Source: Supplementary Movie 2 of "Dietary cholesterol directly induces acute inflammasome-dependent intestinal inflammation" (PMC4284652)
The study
The authors feed zebrafish larvae, adult zebrafish and mice diets enriched in fat or cholesterol, for one short meal or for days, and examine how the intestine responds.

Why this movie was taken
It is part of the analysis of gut motility after extended feeding. It shows the distal intestine of a living 15 days post fertilization Tra-/-;Nac-/- mutant larva given a high-cholesterol diet (standard larval food plus cholesterol) twice a day for 10 days. A separate movie shows a larva on the standard control diet. Larvae were anaesthetised in MS222 and positioned laterally. Imaging is bright-field, in a single greyscale panel, with no fluorescent marker. The methods give 1 s between images, for 2.5 or 5 min; the file has 300 frames, which would fit 5 min, but no clock is printed. There is no scale bar or label in the frames.

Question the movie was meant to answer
How does the wall of the distal intestine move over time in this larva, and do any contraction waves form, in which direction and how far do they travel?

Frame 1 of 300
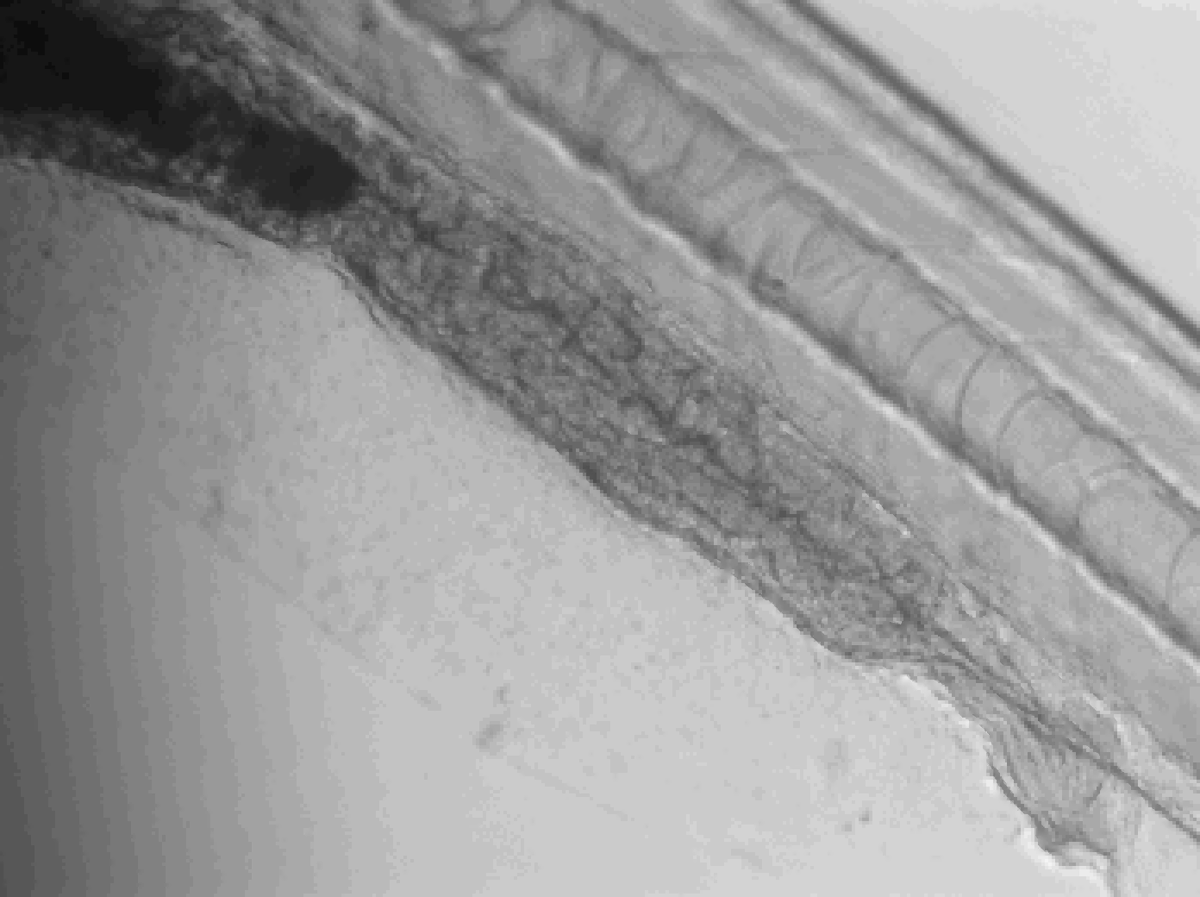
The distal intestine of this larva runs tailward beneath the notochord, whose large vacuolated cells form the ladder-like rod above it, and ends at the vent, where the ventral fin fold begins. Its wall is a folded epithelium wrapped in inner circular and outer longitudinal smooth muscle. In zebrafish larvae generally, enteric neurons and pacemaker interstitial cells of Cajal time the contraction of that muscle: a ring of circular muscle narrows the lumen, and when neighbouring rings fire in sequence the constriction travels, mixing or expelling the contents. The Tra;Nac mutant lacks most body pigment, so the wall can be followed by its own refractive contrast. The experiment asks whether ten days of added cholesterol alters the start, direction or reach of these waves; MS222 may itself dampen them.

At this moment the lumen holds an opaque mass at the head end of the view, probably food residue, that stops at a blunt rear edge. Behind it the gut is translucent and closely folded, with a dark, irregular midline that suggests a nearly collapsed lumen, tapering to the vent. The ventral outline dips inward just behind the mass, which could be a contracting ring or simply resting shape; one frame cannot show motion.

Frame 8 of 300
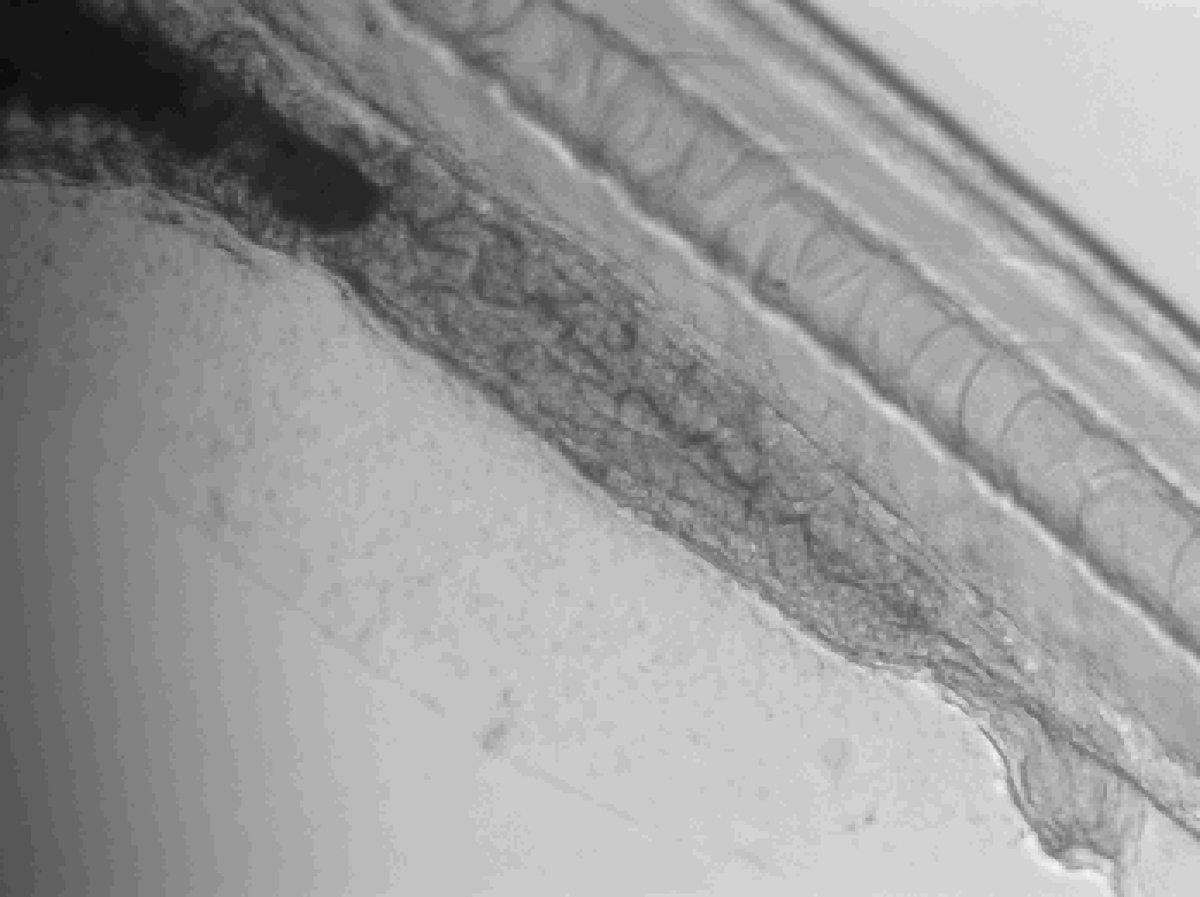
The gut is pushing its food mass toward the vent while the folded segment just behind draws slightly headward to meet it, so the two close up rather than slide together. Over about six seconds the blunt rear of the mass advances by roughly a fifth of a gut width, then stops, and its rear part becomes darker and more continuous with the material headward. The folds behind move the opposite way by about a third of that distance or less, and only the last stretch near the vent drifts slightly tailward. The notochord stays put, so the gut is moving within the body rather than the larva drifting.

This fits circular muscle contracting on the head side and pushing contents into a segment that shortens to receive them, probably through its longitudinal muscle, although recoil from an earlier stretch is possible. The ventral wall near the head end of the view draws in by about frames 3–5, and that bend has moved a short way tailward beneath the mass by frame 8, a first sign of a shallow travelling constriction. The original dip behind the mass stays nearly in place and fills out as the mass arrives, so it looks more like resting shape than a moving wave.

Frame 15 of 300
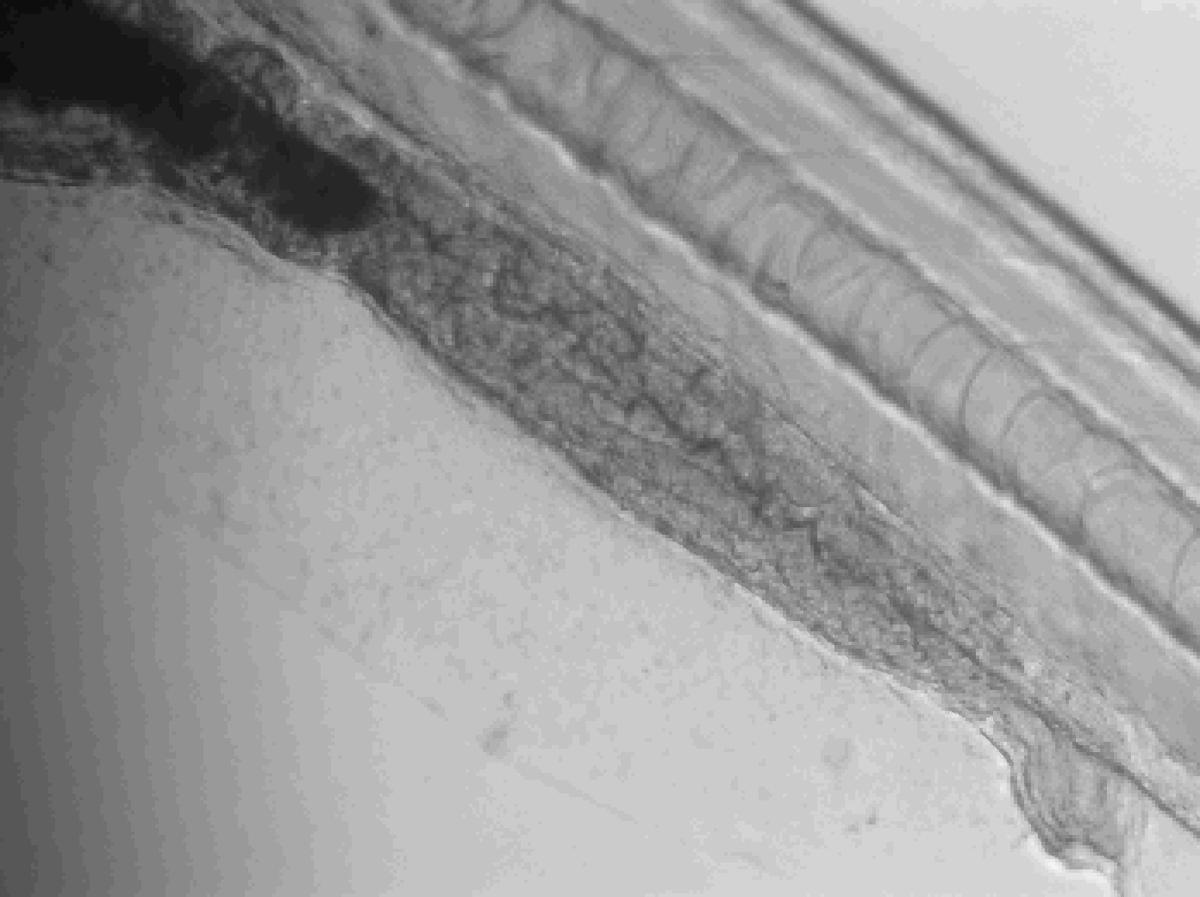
The push now passes into the folded gut. The folds behind the mass reverse and move tailward by about a seventh of a gut width, while the mass, which moved first, holds almost still. The movement is largest next to the mass and only about a third as large toward the vent, so the segment is being pressed from its head side rather than pulled from its tail end. The ventral outline just in front of the vent fills out and its shoulder advances, probably because soft wall and fluid are pressed against a vent that stays shut.

On the head side, the mass becomes thinner and a ragged waist forms just ahead of its rear part, with more pale wall tissue beneath it. The drawn-in stretch of ventral wall now lies further tailward beneath the mass, having covered about a third of a gut width since frame 8. This fits a shallow, travelling squeeze of circular muscle, although tilting or regrouping of the residue could look similar. The dip at the rear of the mass has shifted only about as far as the wall around it, so it is probably carried along. No deep ring has yet passed into the folded segment, and nothing is expelled.

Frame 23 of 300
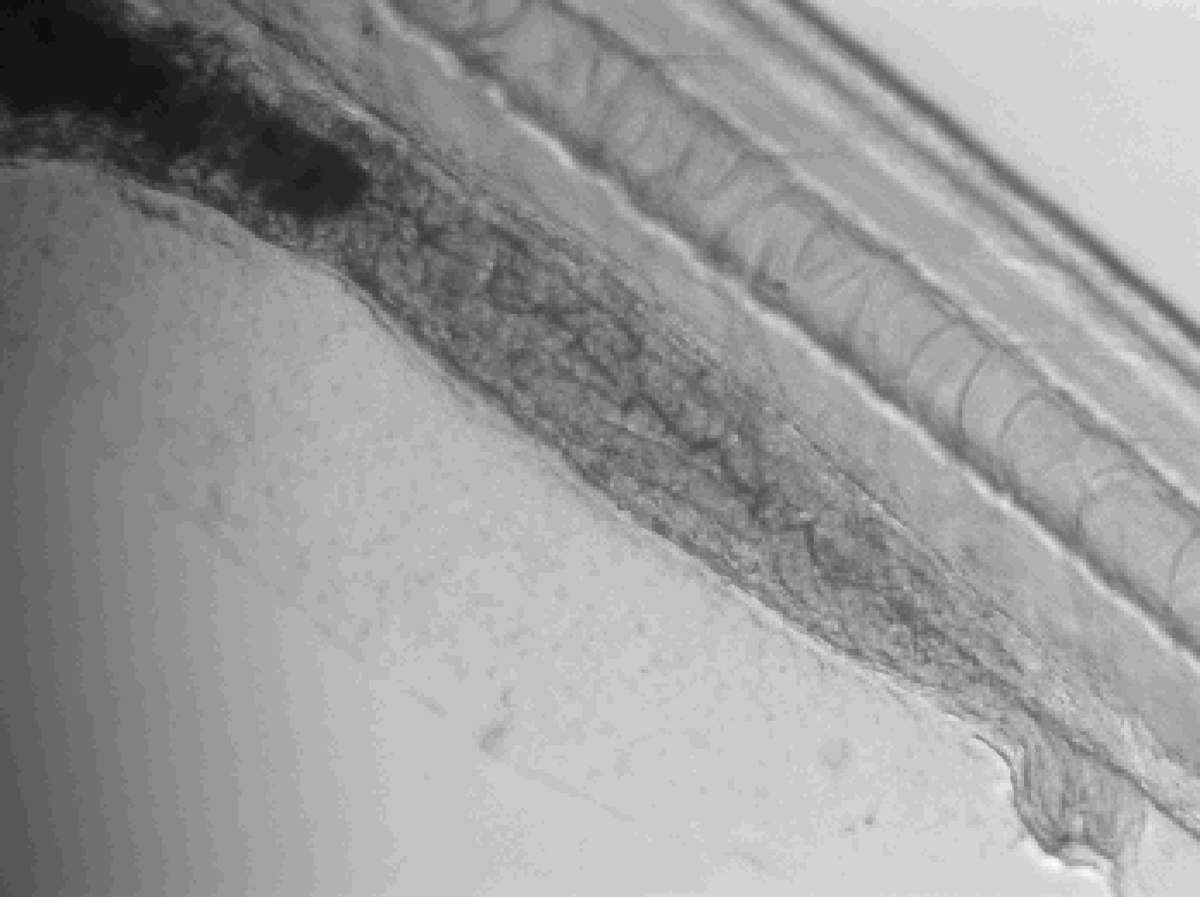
The stroke reverses, and the reversal spreads tailward. The rear of the food mass slips headward by about a seventh of a gut width from around frame 16, and the folds behind follow a few seconds later, giving back about half of their advance by frame 23, with very little movement near the vent. At the head end of the view the gut is drawn up toward the notochord: its ventral outline rises sharply beneath the head part of the mass after about frame 20. The rounded pale wall fold above the mass flattens, and the residue around the waist becomes more granular and spread out instead of pinching off.

This probably means a new bout of circular muscle tightening on the head side while the earlier stretch relaxes and recoils. Rolling of the loop, or contraction just outside the view, could look similar. Beneath the rear of the mass the ventral wall draws in faintly by about frames 18–22, which may be the end of the shallow travelling squeeze; it does not enter the folded segment. So far, contents move back and forth over short distances, with no wave reaching the vent.

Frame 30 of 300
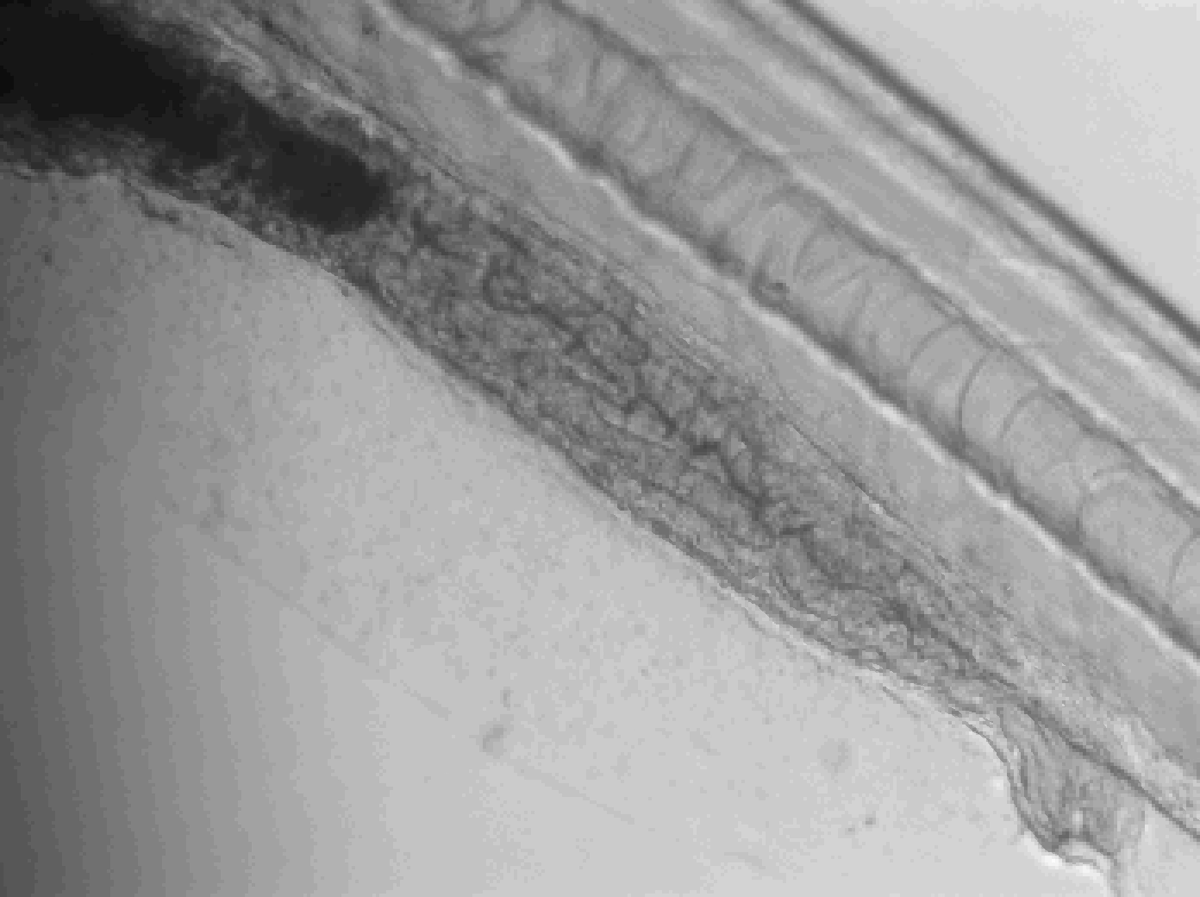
The distal gut has begun another short tailward stroke, so the movement looks repetitive, small back-and-forth shifts about a local set point. The food mass slips a little further headward until about frame 25, then its rear edge advances to where it sat before slipping back. The folds behind lag again, still easing headward until about frame 27 before they begin to advance. The gut's ventral outline beneath the head end of the mass sinks, undoing much of the earlier upward draw, and by frame 30 a fresh bend marks the wall there. Residue once more bridges the ragged waist along the dorsal side.

This fits a second contraction arriving from farther headward, probably from outside the view, as the first stretch of wall relaxes, although a rolling loop could look similar. Behind the mass, the epithelial folds become crisper and rearrange slightly, but no constriction crosses them. The tissue in front of the vent eases slightly headward, opposite to the mass, which argues against the whole tube being pulled from its tail end. Nothing is expelled.

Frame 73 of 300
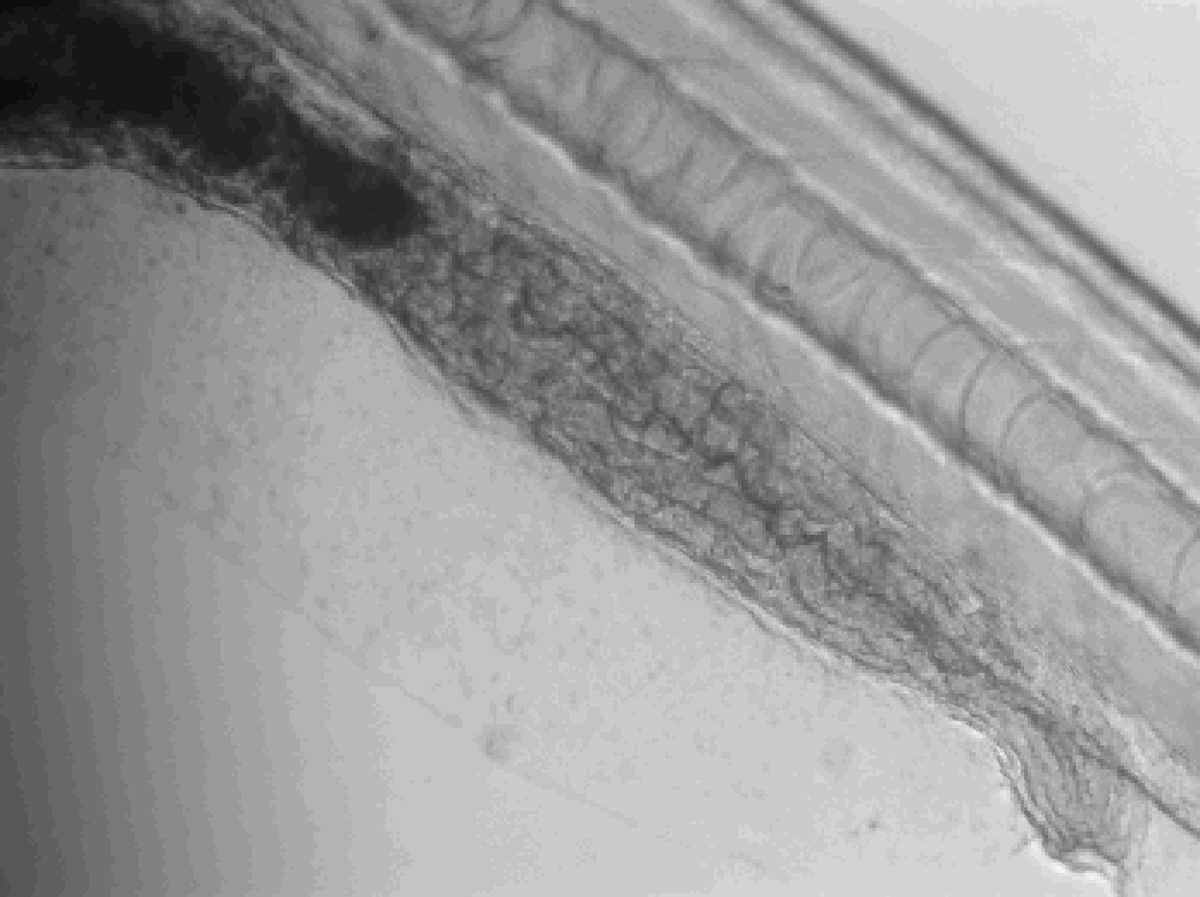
The distal gut makes its largest stroke and then rocks about a new set point rather than clearing its contents. After frame 30 the rear of the food mass advances by nearly a third of a gut width, peaking near frame 45, slips back until about frame 54, peaks again at 66 and eases headward by 73. The strokes are 20–35 s apart, a pace consistent with rhythmic smooth-muscle activity, though I cannot tell whether pacemaker cells or enteric neurons set it.

During the first advance the ventral wall beneath the mass draws in progressively further tailward, over about one gut width between frames 34 and 39, which fits a shallow travelling constriction; a fainter one accompanies the second advance. At the head end, by contrast, a bend runs headward over frames 41–45, and another leans the same way around 50–54, so this stretch probably sends contractions both ways. In other zebrafish larvae, muscle activity also starts on the oral side of a food bolus and spreads in both directions (PMC8821699). The folds behind the mass are dragged to and fro almost together, moving less toward the vent, so the folded segment shortens to absorb the push. No deep ring crosses it and nothing is expelled.

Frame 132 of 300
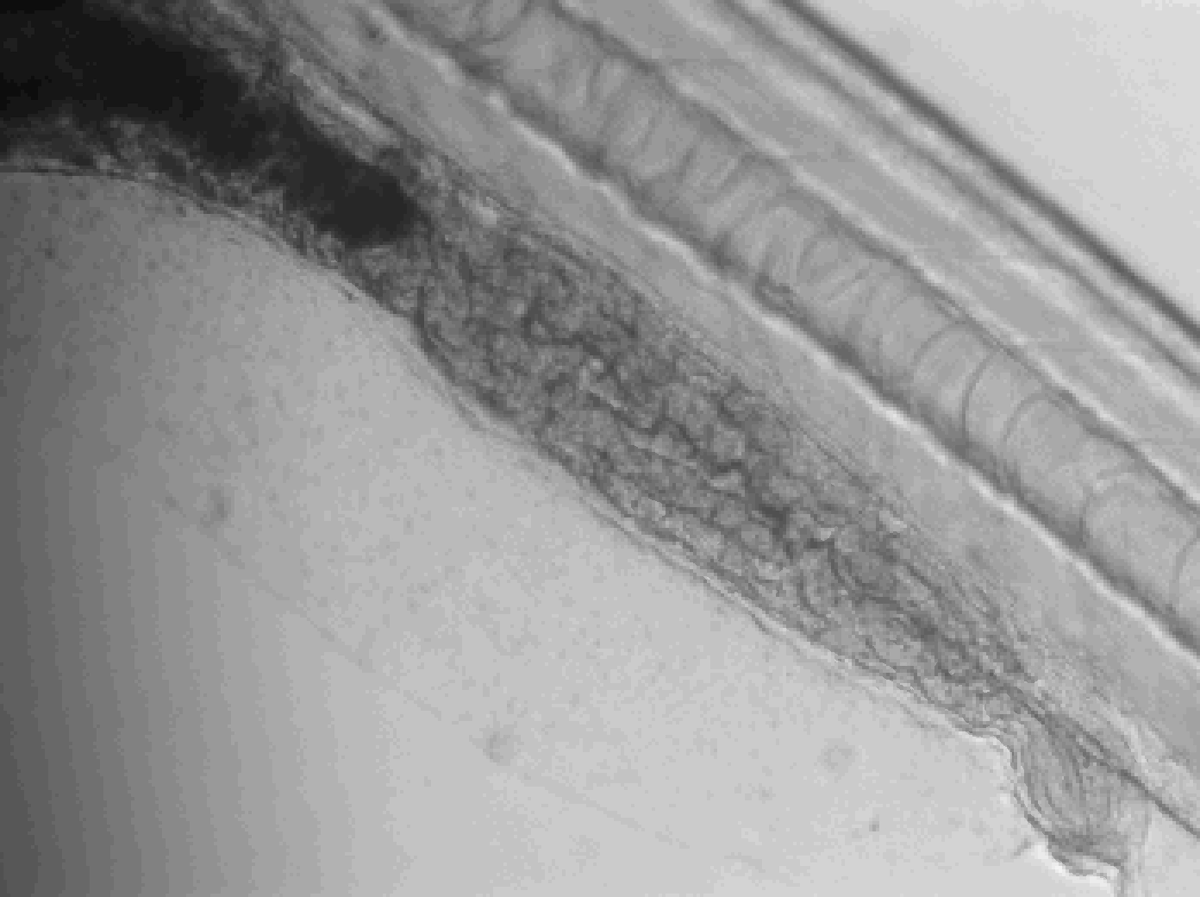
The folded distal segment now sits further toward the vent, while the food mass has barely moved on balance, so the gut wall is again slipping relative to its contents. Compared with frame 73, the shoulder before the vent has shifted tailward. The last stretch of folded gut looks fuller and the tissue at the vent shorter, which suggests wall and any fluid are being pressed against a vent that stays closed. Longitudinal muscle pulling the tube tailward would look much the same.

The rhythm continues in smaller strokes: the mass peaks near frames 90 and 120 and is furthest headward near 103 and 132, about 30 s apart. The folds just behind now move in opposition, tailward as the mass slips headward. The ventral bend lies just behind the mass as a crease, sharpest around frames 128–132, when the tissue on its two sides is furthest apart. A passive buckle should instead sharpen as the sides approach, so this favours a ring of circular muscle squeezing both ways. The wall beneath the mass draws in slightly before the crease does, so the contraction probably arrives from the head side. A fainter ripple marks the wall at the head end of the view about every 10 s. No residue enters the folded segment or leaves the vent.

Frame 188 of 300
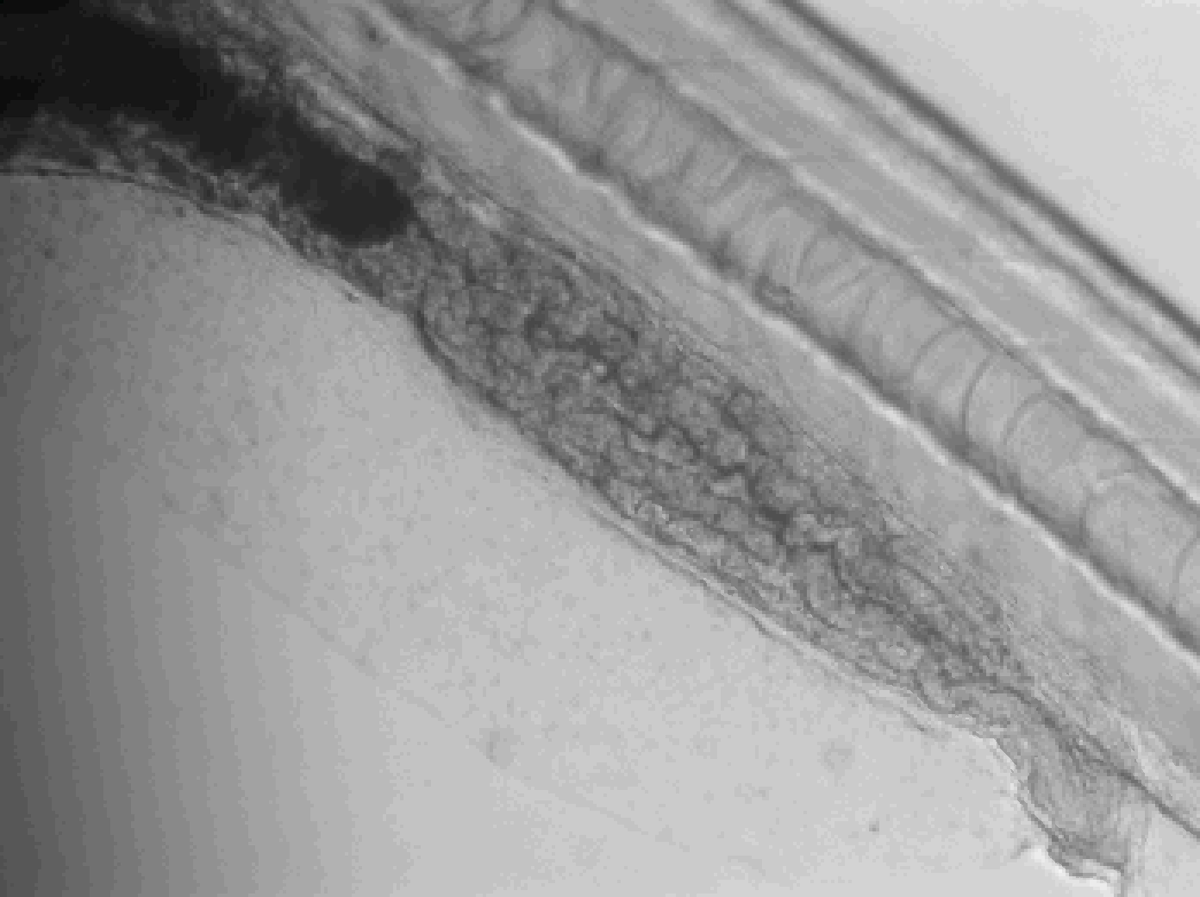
The distal gut keeps a slow rhythm without clearing its contents, and the strongest movement is now where the filled gut meets the folded gut. The ventral crease just behind the mass sharpens into curved wall folds around frame 163, softens through about frames 170–176, then deepens again by frames 184–188, in nearly the same place and nearly 30 s after its sharpening at 132. Before each sharpening the wall beneath the mass draws in first: from about frame 150 under its middle to 162 at the crease, and again from 181 to 185. The crease is therefore probably where a shallow, tailward-travelling contraction of circular muscle arrives, rather than a fixed buckle.

The mass moves in time with it: its rear edge is furthest tailward near frames 148 and 176 and furthest headward near 162 and 188–190, as the crease is sharp. The folds just behind move tailward as the mass goes headward, so the wall is not simply sliding as a unit; the contraction seems to press tissue away on both sides. Compared with frame 132, the rear of the mass is about where it was, while the folds behind keep almost the same arrangement and their movement fades toward the vent. No clear ring crosses them and nothing visible leaves the vent, so this still looks like local mixing or holding.

